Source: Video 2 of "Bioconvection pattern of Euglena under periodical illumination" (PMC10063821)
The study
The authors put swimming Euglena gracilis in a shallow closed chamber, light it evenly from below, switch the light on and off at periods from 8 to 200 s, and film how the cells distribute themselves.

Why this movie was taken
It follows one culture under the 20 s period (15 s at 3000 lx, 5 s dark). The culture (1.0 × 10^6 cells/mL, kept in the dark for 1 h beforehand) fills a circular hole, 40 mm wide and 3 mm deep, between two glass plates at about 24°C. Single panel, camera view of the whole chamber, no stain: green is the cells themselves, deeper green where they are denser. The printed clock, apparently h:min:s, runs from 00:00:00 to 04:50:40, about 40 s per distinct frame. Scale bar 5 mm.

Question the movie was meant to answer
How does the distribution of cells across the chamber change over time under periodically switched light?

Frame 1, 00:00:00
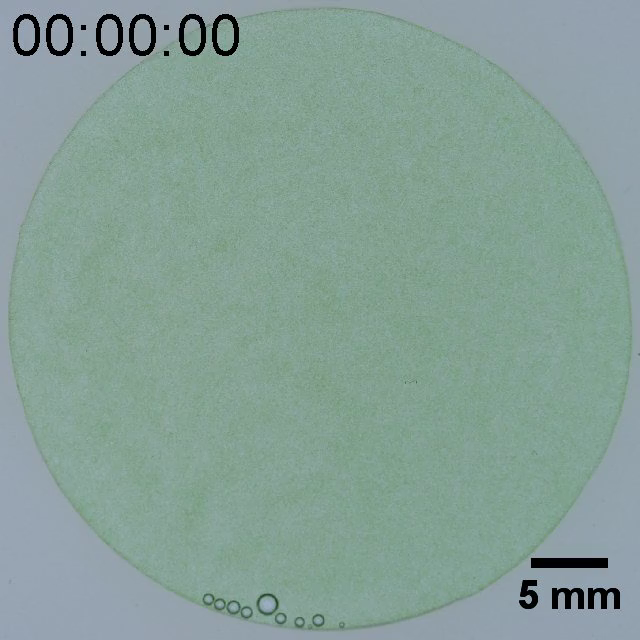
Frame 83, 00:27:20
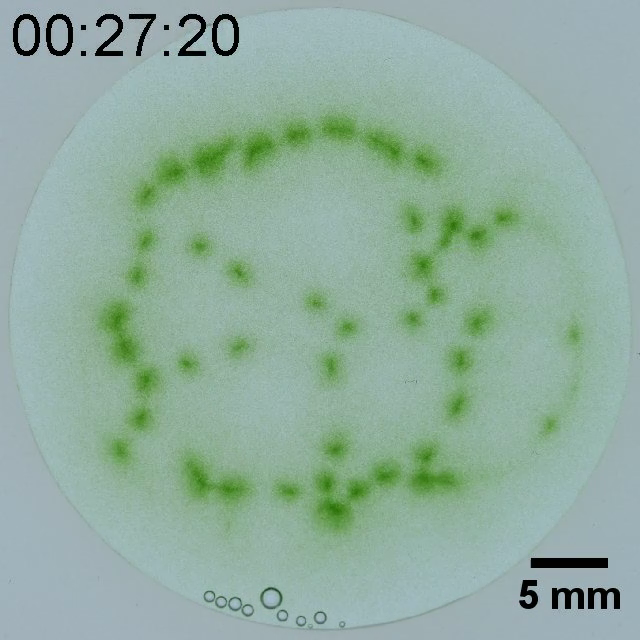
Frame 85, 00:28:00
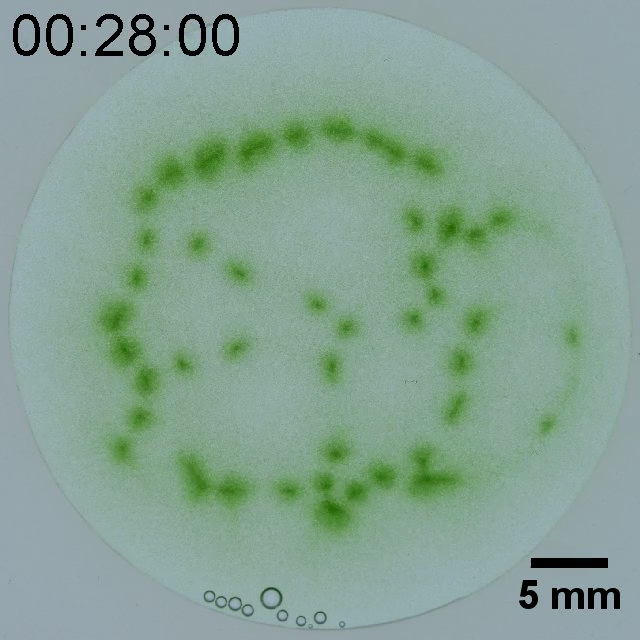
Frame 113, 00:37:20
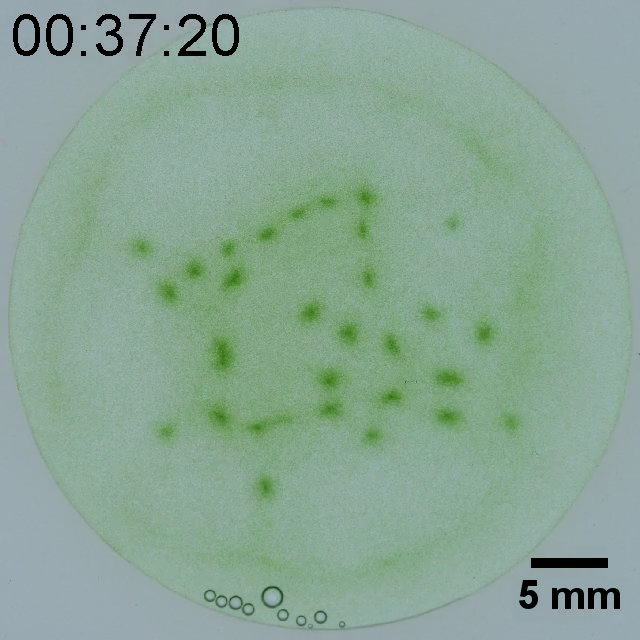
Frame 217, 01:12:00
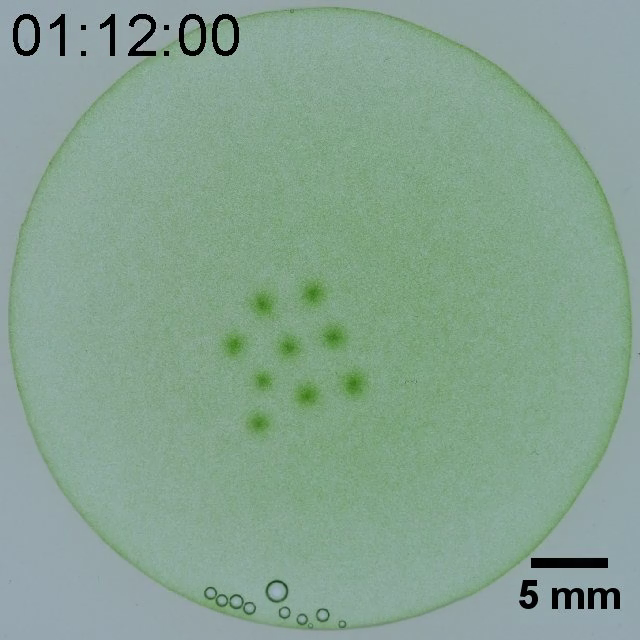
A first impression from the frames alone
A near-steady ring of plumes doubles into two diverging lines almost simultaneously, one going inward and one outward. Seen: at 00:28 there is one peripheral chain. At 00:33:20 it is two roughly parallel lines of smaller clusters on several sides of the chamber. By 00:37 the inner line has moved inward as linked, fairly straight segments meeting at a corner, while the outer line has become a diffuse band nearer the wall. By 00:49 there is a thin line of cells at the wall. Inference: division on several sides within minutes points to a chamber-wide trigger, such as a change in phototactic or gravitactic drive or in the unseen dark phase, rather than local plume competition. The opposite travel of the two lines may mean cells on the two flanks respond to opposite lateral light gradients, or that two behavioural subpopulations separate. Ordinary coarsening would reduce the number of lines, not double it.

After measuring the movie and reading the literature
Euglena plume ring splits as gathering turns to spreading
In one dish of swimming Euglena under 20-second flashing light, sinking clumps of cells that had gathered into a ring pulled apart over a few minutes into an inward and an outward line around much of the ring, and 8 of 12 clumps inside the ring that had been drifting mostly toward it turned back.

The reader's event is real, in one movie with no replicate. From about 20 to 32 min the densest structure is a ring of plumes 12.1 mm from the centre. It then forks into an inward and an outward line over most of the circumference. Sixteen of 18 sectors broaden, over several minutes; the two at 320-360 degrees do not. By eye at least seven plumes stretch across the chain and separate, four at the top and three at the bottom. On the right one dumbbell formed and fused again. Plume number barely changes, so the line doubles, not the plumes.

Tracking added something the reader did not report. Interior plumes had mostly been drifting outward, toward the ring. Followed through the event, 8 of 12 turned back, against 1 of 28 and 0 of 28 plumes in two earlier periods. For outer plumes only 3 of 7 turned back, so a reversal on both sides is not established. An outer arc on the right kept moving inward to about frame 109-115. Image contrast peaks at frame 85, when the clearing near the wall and the interior background begin to fill, ahead of most forks. That suggests cells leave the ring before it splits.

The cause is untested. The lamp is steady at the snapshots except for one bright frame, and similar frames later do nothing, but dark phases are unrecorded. The reader's chamber-wide trigger is one possibility: a shift in how cells respond to light or shade, in line with published Euglena light responses. Ring overload is nearly as likely: parts with a higher peak fork first, although sector mass is not significant. Plumes nearer the ring tend to turn first, a weak result. Two subpopulations or opposite light gradients are unnecessary, because one population leaving a ring must travel both ways.

The 200 s movie shows no fork, under a different regime. The paper's Figure 2C pictures the double line and Figure 2D contains one fork, but the text says the spots moved in random directions. The ordered fork and interior turn-back are not described there or in the papers opened; two older Euglena bioconvection papers were not opened. Decisive tests: repeats with logged light, side views of plume height, and swimming measurements before and after 28 min.

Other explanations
1. Ring overload: plumes grow until they divide, and crowded neighbours leave only the direction across the chain. For: at least 7 cross-chain divisions, higher-peak sectors fork earlier, mass peaks at frame 85, weaker later arc never forks. Against: sector mass itself not significant (p=0.12); one dumbbell re-fused; does not alone explain undivided interior plumes turning back, unless the repelled inner line pushes them. About 38%, not separable from the favoured reading here.
2. Large-scale circulation that carries plumes toward the ring, then away when mean cell height changes. For: turning time of 12 interior plumes falls with radius (rho -0.62, p=0.03). Against: not significant without r<5 mm (-0.50, p=0.11); no depth information. About 12%.
3. Unseen lamp or timing change, or a knock, near frame 83. For: one bright frame. Against: similar frames do nothing. Not excluded. About 7%.
4. Two subpopulations or opposite imposed light gradients. No evidence; individual interior plumes changed direction. About 3%.
5. Oxygen-driven gathering as in Chlamydomonas (PMC8633776): untested.

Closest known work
Nearest: PMC10063821 (opened; source). Same movie; stages pictured and one fork plotted. Left as new: the ordered fork, cross-chain divisions and turn-back of 8 of 12 interior plumes.
PMC5199022 (opened, passages): sign of E. gracilis lateral flux depends on mean light; a possible mechanism, no reversal in time at fixed light.
PMC5325543 (opened, passages): photophobic response changes over hours; no bioconvection.
PMC11588070 (opened, passages): positive versus negative phototaxis by beat switching; no collective pattern.
PMC12806025 (opened, passages): bacterial plume lattice with migration, merging and birth; no ring or reversal.
PMC8633776 (opened, passages): reversible Chlamydomonas aggregation on changing light; no plumes.
Suematsu 2011 and Shoji 2014 (localized Euglena bioconvection) not opened, so earlier plume splitting is not excluded.

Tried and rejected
Reversal 'almost everywhere', as first drafted: narrowed, because the paired test gives 11 of 19 off-ring plumes and outer plumes are not significant. Division all round: rejected, none completed in the right-hand view. Automatic division count: misses visible ones. Frame 83 flash as trigger: unsupported. First turning-time correlation, all interior plumes, was null (rho 0.05); restricted to 2.5-10.3 mm it is -0.62, p=0.03, and without r<5 mm -0.50, p=0.11, so inward spread is only suggestive. Strict simultaneity and plume doubling: rejected. Sector total corrected from 20 to 18. A check was a failed script. Not possible here: a replicate, logged dark phases, side view, single-cell swimming.

